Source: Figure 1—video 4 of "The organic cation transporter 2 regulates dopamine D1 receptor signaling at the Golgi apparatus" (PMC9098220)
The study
The authors use fluorescent nanobody biosensors in living cultured cells and mouse striatal neurons to ask where in the cell the dopamine D1 receptor (D1DR), a G protein coupled receptor, is active after an agonist is added.

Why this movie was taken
It is one of a set comparing two agonists, dopamine and the membrane-permeant, D1-selective SKF81297, in two cell lines. Here HEK293 cells expressing D1DR receive 10 µM SKF81297 (spelled SKF81927 in the caption). Three panels show the same field by spinning disk confocal: left, D1DR (magenta); middle, Nb6B9-GFP (cyan), a nanobody that binds the receptor only in its active conformation; right, a Golgi marker (yellow; GalT-mRFP in the matching figure). The printed clock runs from -100 s to 1100 s, about 20 s per frame; time zero is presumably agonist addition. The scale bar is 10 µm in the matching figure; its length is not stated for the movie.

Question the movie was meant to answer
Does the distribution of the active-receptor sensor change after the agonist is added, and if so, where and when?

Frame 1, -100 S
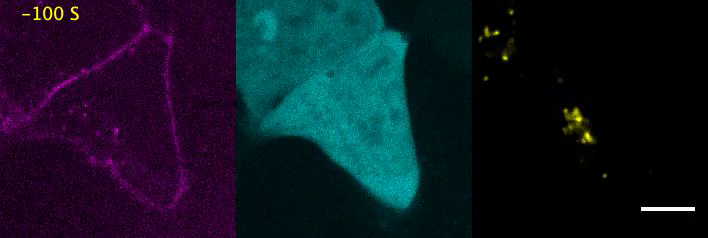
These HEK293 cells express D1DR, a receptor that, when dopamine binds, opens its cytoplasmic face to couple Gs and raise cAMP. Like other membrane proteins, D1DR is made in the ER and passes through the Golgi on its way to the surface, so a cell can hold receptor in both places. Nb6B9-GFP is a soluble probe that can dock on that cytoplasmic face only once the receptor is active, so its movement from cytosol to a membrane reports where activation occurs. SKF81297 crosses membranes, so it could in principle reach internal receptor as well as surface receptor.

Before agonist, the system is at rest. D1DR lines the plasma membrane, strongly along the contact with the neighbouring cell, where two membranes probably lie together; a few internal puncta, some near the Golgi, may be receptor in secretory or endocytic compartments. The Golgi marker shows a compact cluster in the central cell. Nb6B9-GFP fills the cell interior, with no rim matching the receptor-rich surface and at most about a tenth more signal at the Golgi than around it; its small dim patches are probably organelles that exclude it. The neighbouring cell already holds a dense sensor patch beside its Golgi that neither the Golgi marker nor D1DR outlines. It is probably a sensor-rich body or nuclear lobe, not active receptor. Receptor is therefore present without clear sensor recruitment, indicating little basal activity, although a bright soluble pool could hide weak binding.

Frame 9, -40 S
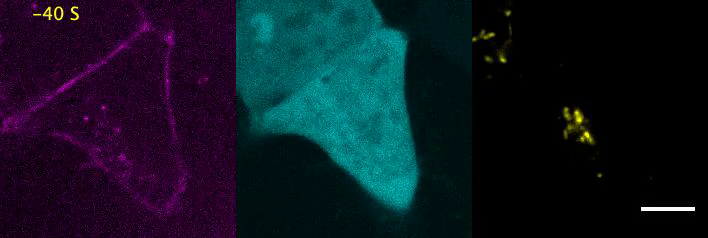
The cells are still at rest about 40 s before agonist: Nb6B9-GFP stays spread through the cytoplasm, with no rim along the receptor-lined surface and no gathering at the Golgi. This stable baseline matters, because it shows the sensor does not drift onto membranes by itself over a minute.

Rest does not mean the membranes are still. D1DR puncta between the cell contact and the Golgi region change position and number from frame to frame, while the Golgi cluster keeps its place and rearranges only slightly. Such mobility suggests that many puncta are small transport carriers or endosomes, perhaps moving along microtubules, rather than fixed Golgi elements; some may simply pass through the thin optical section, and 20 s sampling cannot reveal their direction. Since no sensor spots match them, this receptor traffic looks constitutive, without detectable activation. The sensor-poor patches largely persist, which fits organelles that exclude a soluble protein.

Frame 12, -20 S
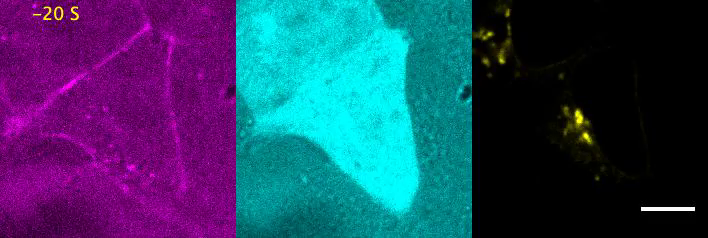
The cells still look close to rest, with no clear sign that D1DR has been activated. The jump in Nb6B9-GFP is not recruitment or new sensor: signal rises in the cell-free medium and in the receptor panel too, within 20 s, as expected from stray light, perhaps while the dish is handled for agonist addition. In a companion recording of HEK293 cells given dopamine, a similar jump falls exactly at time zero, so agonist may be arriving about now here. The central cell's sensor has no distinct rim or Golgi focus, but most of its Golgi region is saturated, so weak binding could be missed. The dimmer neighbouring cell is not saturated. One of its Golgi elements carries a sensor spot slightly above the noise while another carries none, so recruitment there is at most just beginning.

D1DR still marks the cell contact and free edge, and its internal puncta have again changed pattern, with several now near the lower cell margin. This fits continuing traffic, although a small focus shift could also bring different carriers into view. The Golgi keeps its main bright elements. The faint cell outline in the Golgi panel is probably optical, since Golgi enzyme would be unlikely to spread along the surface this quickly.

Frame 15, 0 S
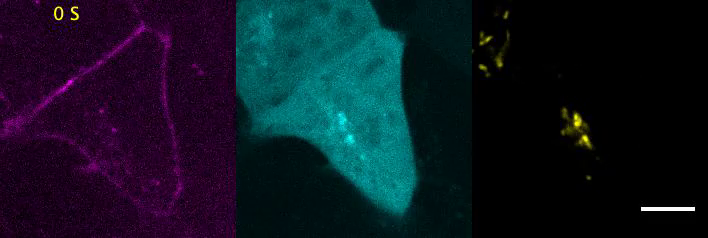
D1DR appears to have become active at the Golgi. Nb6B9-GFP now gathers in two foci that match the brightest elements of the central cell's Golgi, where sensor is almost 1.8 times its surroundings; a third, weaker spot lies just beyond them toward the cell tip. Bleed-through from the Golgi marker is unlikely, since those elements were already bright at -40 s with almost no extra sensor. Onset in the central cell lies between -40 and 0 s, as near-saturation at -20 s could have hidden it. In the neighbouring cell, spots now sit on several Golgi elements, including one that carried none at -20 s, so recruitment there mostly developed in the last 20 s.

If agonist has just arrived, SKF81297 probably crossed the plasma and Golgi membranes to reach the receptor's lumen-facing binding site, and the opened cytoplasmic face captured sensor. This is too fast for surface receptor to be the likely source, favouring receptor already resident there. D1DR shows only faint puncta nearby, so that pool may be small.

The surface remains receptor-rich yet shows no distinct sensor rim. The probe can form one: in a companion recording of HEK293 cells given dopamine, a clear rim appears within 20 s. Here, weak recruitment may be masked by a larger soluble pool, or partners such as Gs may compete for the site.

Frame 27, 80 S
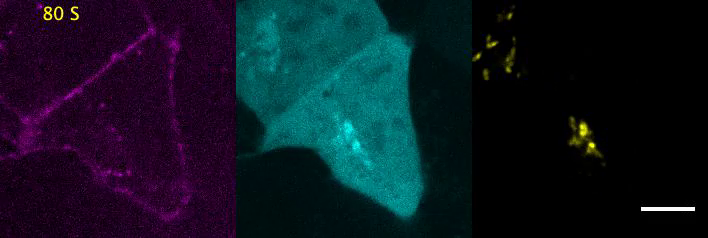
D1DR activation at the Golgi is now sustained and marks more of the organelle. Nb6B9-GFP stays on the two brightest elements and also marks dimmer ones beside and below them, forming a chain that follows the Golgi marker. In the central cell, Golgi-bound sensor rose by only about a fifth from 0 to 40 s and has been level since. Most of the recruitment was therefore already in place at 0 s, and occupancy of the Golgi receptor pool by agonist is probably near steady, while sensor exchanges on the cytoplasmic side. In the neighbouring cell, Golgi-bound sensor keeps climbing to 80 s, partly because more of its Golgi comes into view, so the response is not unique to one cell. The dense patch that cell already held at rest is separate from this response.

A small Golgi-marked element near the cell contact acquires sensor by 20 s, then fades by 80 s, perhaps a carrier leaving the optical section. Its weak marker signal also argues against bleed-through.

D1DR puncta clustered near the lower margin have no matching sensor spots, so receptor abundance alone does not predict recruitment. The surface still lacks a convincing rim; the slightly sharper contact edge may only reflect the two cells' different sensor levels.

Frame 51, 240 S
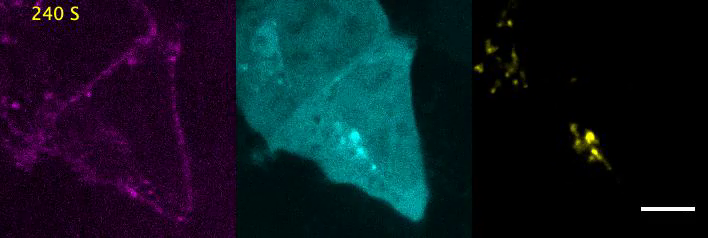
D1DR stays active at the Golgi, with activation holding rather than spreading to other membranes. Nb6B9-GFP keeps the two main foci, and the smaller third spot, which has flickered since the response began, becomes steady and bright from 160 s at the tip of a thin Golgi extension. Golgi marker and sensor shift together, so new sensor shapes partly reflect Golgi remodelling. In the neighbouring cell, sensor spots sharpen near its Golgi. The small Golgi-marked element beside the contact reappears by 120 s already carrying sensor, is brightest in both signals at 140 s, and dims in both by 240 s. This joint rise and fall supports its earlier fading as movement out of the section rather than inactivation.

The receptor-lined contact thins and loses its even line, while D1DR signal strengthens near the lower margin and left corner. Agonist-driven endocytosis, known for D1DR, could contribute, but the cell edge also spreads outward there, so sloping or ruffled membrane could look similar. These puncta and the surface still show no clear sensor enrichment, though weak binding or competition from Gs or arrestin cannot be excluded.

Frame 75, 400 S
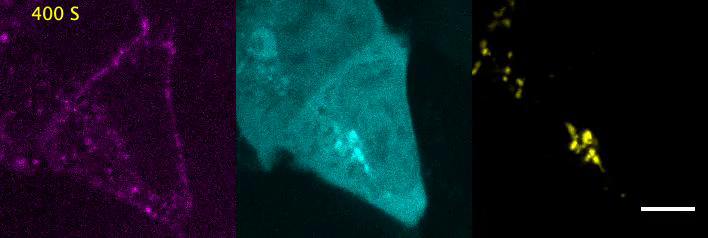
D1DR remains active at the Golgi while more receptor gathers in puncta inside the cell. Nb6B9-GFP gradually bridges the second main focus and the extension tip, so they now form an almost continuous strand. The Golgi marker fills in along the same path and its total signal grows by about half, while sensor relative to its surroundings hardly changes. More Golgi membrane in the section, by remodelling or movement into focus, therefore explains the growth better than additional activation. Beyond the tip, a small Golgi-marked element, first faint at about 320 s, is clearly separate by 400 s and coincides with a faint sensor spot. It may be a carrier or fragment still holding active receptor.

From about 320 s, discrete D1DR puncta multiply between the contact and lower margin, roughly doubling. The contact line is weaker than at the start and the free edge is patchier, although its average receptor signal has not fallen. Agonist-driven endocytosis from part of the surface is therefore plausible, and bleaching is an unlikely cause, but cell spreading and reshaping could also bring vesicles into the section. Most puncta lack matching sensor, so internalised receptor may be inactive, occupied by arrestin or other partners, or too sparse to detect above soluble sensor.

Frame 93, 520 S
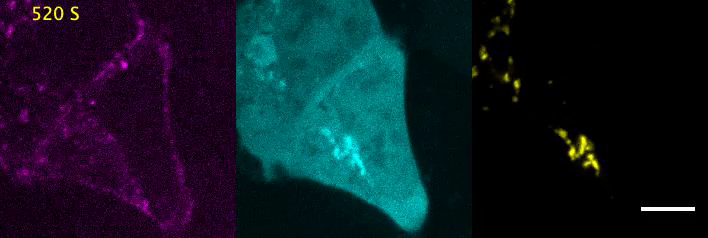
D1DR stays active at the Golgi, and the sensor now reveals more of the organelle's outline. Nb6B9-GFP strengthens along the arm pointing toward the cell contact, becoming distinct by about 460 s and persisting, while the strand on the opposite side stays bright. The Golgi-marked arm also stretches outward and partly thins, so remodelling or movement into the section probably contributes alongside continued activation. Nearly nine minutes after presumed agonist addition, this Golgi pool shows no visible loss of sensor binding.

The small Golgi-marked element beyond the strand's tip is lost after 400 s. A similar element appears slightly farther out at 460 s, again with a faint sensor spot, which modestly supports a carrier holding active receptor.

A bright D1DR punctum appears beside the contact at 440 s and remains there, without clear matching sensor. It may be an endosome carrying internalised receptor. Elsewhere, puncta near the lower margin give way to a more diffuse haze by 520 s, so internal receptor is not steadily accumulating as discrete vesicles.

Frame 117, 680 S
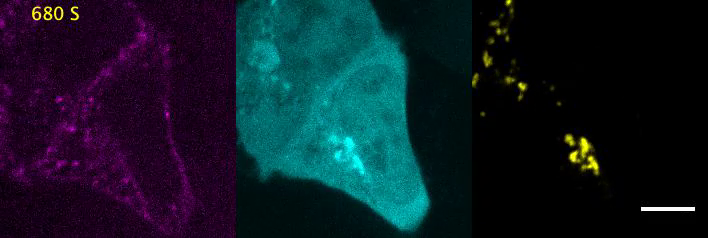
D1DR remains active at the Golgi, but the Golgi draws in its arm. The Golgi-marked arm toward the cell contact fades and shortens mainly after 560 s, leaving a compact cluster by 680 s, and Nb6B9-GFP shortens with it while staying bright on the main elements. This fits organelle remodelling or movement out of the section better than receptor inactivation.

Nearer the contact, a small Golgi-marked element coincides with a sensor spot from about 620 s, which is still faintly present at 680 s, so active receptor can also sit on small Golgi-derived or outlying elements.

Discrete D1DR puncta are again numerous between the contact and lower margin, mostly without matching sensor, consistent with continuing endocytosis and trafficking. The bright punctum beside the contact is lost by 560 s, so its persistence was brief. The broad sensor band now clearer along the contact is probably cytoplasm squeezed between it and the nucleus, whose oval outline emerges, rather than recruitment to surface receptor.

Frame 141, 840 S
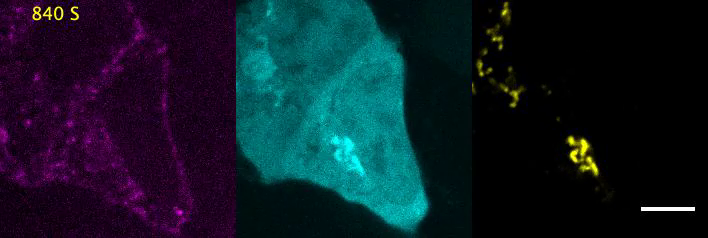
D1DR remains active at the Golgi, with no visible loss of binding 14 minutes after presumed agonist addition. In the central cell, the Golgi elements stay compact and join into thicker, more continuous curves, and Nb6B9-GFP follows the same shape, so active receptor stays with these membranes as they rearrange. In the neighbouring cell, a sensor spot lengthens into a short strand by 760 s, alongside Golgi-marked elements that later look branched, again linking the sensor's shape to that of the organelle.

The small Golgi-marked element between the central Golgi and the contact stays in view throughout and gradually approaches the Golgi. Its sensor spot is brightest at 760 s and weaker afterwards, but the marker on it also dims over the same frames, so a shift within the section could explain the fading as well as a change in active receptor. Its approach suggests an element drawing in toward the Golgi rather than one leaving for the surface.

From 720 s, D1DR puncta gather in the cell's narrow tip, briefly forming a line at 780 s. These may be endosomes or folded surface membrane. They lack matching sensor spots, although the bright cytoplasm there could hide weak binding.

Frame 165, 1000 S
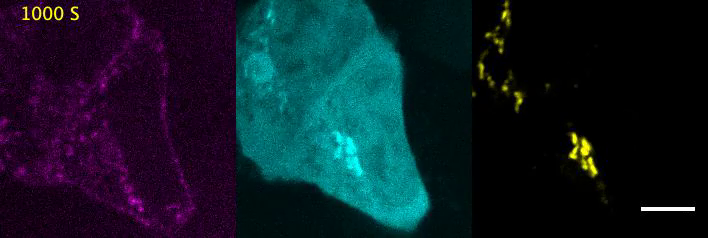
D1DR stays active at the Golgi almost 17 minutes after presumed agonist addition, and the response still shows no sign of ending. In the central cell, the looped Golgi elements pack into a tighter, elongated cluster, and Nb6B9-GFP changes shape with them, so remodelling explains the new outline better than a change in receptor activity. A small sensor spot just below the cluster at 860 to 880 s lies on a Golgi-marked dot, then both are lost by 920 s; a carrier passing through the section could explain this.

In the neighbouring cell, a sensor strand along the upper Golgi, already visible at 840 s, covers more area and brightens by about 900 s, then holds to 1000 s as the Golgi marker there grows. More of that Golgi's active receptor is therefore visible, through further recruitment or movement into focus.

D1DR puncta brighten along the lower margin near the cell's tip from 900 to 920 s and largely persist, still without matching sensor. They are probably endosomes or folded surface membrane, so the receptor-rich sites and the detectable active pool remain separate.

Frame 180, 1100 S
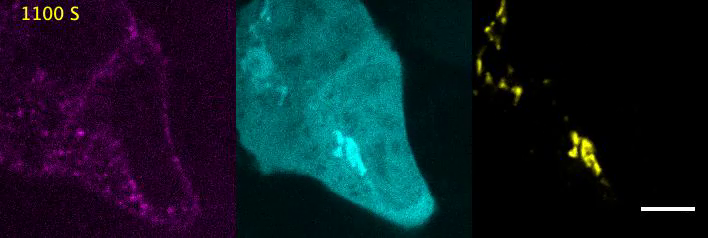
D1DR is still active at the Golgi at the end of the recording, more than 18 minutes after presumed agonist addition. In the central cell, the two neighbouring sensor-rich blocks join into one continuous strip by about 1060 s, and the Golgi marker becomes similarly continuous, so the membranes are probably still remodelling with active receptor on them. Faint sensor along the thin tail toward the cell tip hints at weaker binding there. In the neighbouring cell, the upper and lower sensor strands change shape with their Golgi elements while keeping similar strength, so the response there is not ending either.

D1DR puncta are numerous from the contact to the lower margin. The contact line now carries roughly a quarter less receptor than at the start, while the free edge is only slightly weaker. Endocytosis probably contributes to the loss at the contact, though a changing membrane angle could too; bleaching should have dimmed both edges and the interior, where receptor signal has risen. These puncta still lack clear matching sensor.

Overall, the detectable change is rapid, sustained recruitment to the Golgi. Surface activation is not excluded, because soluble sensor or competing partners could hide it.

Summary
D1DR is made in the ER and passes through the Golgi to the surface, so a cell can hold receptor at both sites. Nb6B9-GFP, a soluble sensor, docks on the receptor's cytoplasmic face only when the receptor is active. From -100 to -40 s, the central cell's sensor filled the cytoplasm evenly while D1DR lined the surface and cell contact. At 0 s it had gathered on the brightest Golgi elements at almost 1.8 times its surroundings; near-saturation at -20 s hides the exact onset. Golgi-bound sensor levelled off by about 40 s and stayed to 1100 s, following the organelle as it extended, drew in its arm (mainly 560–680 s) and became a compact strip. Later growth of the sensor-marked area tracked the Golgi marker, so it reflects more Golgi in view rather than clear further activation. The neighbouring cell's Golgi responded more weakly; its dense sensor patch predated agonist. Membrane-permeant SKF81297 probably reached receptor already resident in the Golgi. Meanwhile receptor at the cell contact fell by roughly a quarter, the free edge changed little, and D1DR puncta multiplied, especially from about 320 s. This is consistent with endocytosis, although cell spreading and reshaping may contribute; bleaching is unlikely, since interior receptor signal rose. Most puncta lacked matching sensor.

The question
Yes: the sensor's distribution changes, from even cytoplasm to clear enrichment at the Golgi. The movie answers this clearly for the Golgi. The -100 s frame shows no clear enrichment, 0 s shows the first clear foci, and 400, 680 and 1100 s show recruitment that follows the Golgi marker and does not end. Onset lies between -40 and 0 s, and the exact addition time is only presumed. A stray-light jump at -20 s resembles one at time zero in the companion dopamine movie, so agonist may have arrived about 20 s before the printed zero.

It answers only partly for other sites. No convincing sensor rim appears at the surface, yet soluble sensor or competing partners could hide activation there. The companion movies help: in HEK293 cells given dopamine, the sensor forms a surface rim within 20 s with little change at the Golgi, so the probe can report surface receptor and a similar light jump alone does not drive it to the Golgi. In a HeLa cell given SKF81297, sensor gathers at the Golgi between 20 and 120 s and stays. These are single fields, and none is a vehicle control.

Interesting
1. Sensor is strong at the Golgi, where D1DR is faint, and undetectable at the receptor-rich surface. In HEK293 cells, endogenous G proteins are abundant at the plasma membrane and virtually undetectable at the medial-trans Golgi (PMC11548881), so Gs might occupy surface receptor and leave Golgi receptor free for the sensor. Yet dopamine does produce a surface rim in the companion movie, so competition alone may not suffice, and sensor abundance may matter. The mismatch is clear, its cause uncertain. Test: deplete Gs or arrestins, match sensor levels, and use a second sensor such as mini-Gs.

2. Golgi binding persists for 18 minutes with no visible decline, while receptor at the cell contact appears to decrease. The Golgi pool may escape desensitisation, be replenished by synthesis, or be prolonged by the bound nanobody. Persistence is clear, mechanism speculative. Test: block synthesis with cycloheximide, inhibit GRKs, add a permeant antagonist late, and vary sensor expression.

3. Small Golgi-marked elements outside the main cluster sometimes carry sensor (20–40, 120–240, 400, 460, about 600–860 and 860–880 s). One stayed in view from about 600 s and drew closer to the Golgi by 860 s. Active receptor might travel on such carriers, in either direction, or they could be Golgi fragments crossing the section. Confidence is low to moderate. Test: faster volumetric imaging with carrier markers, plus nocodazole or a 20 °C exit block.

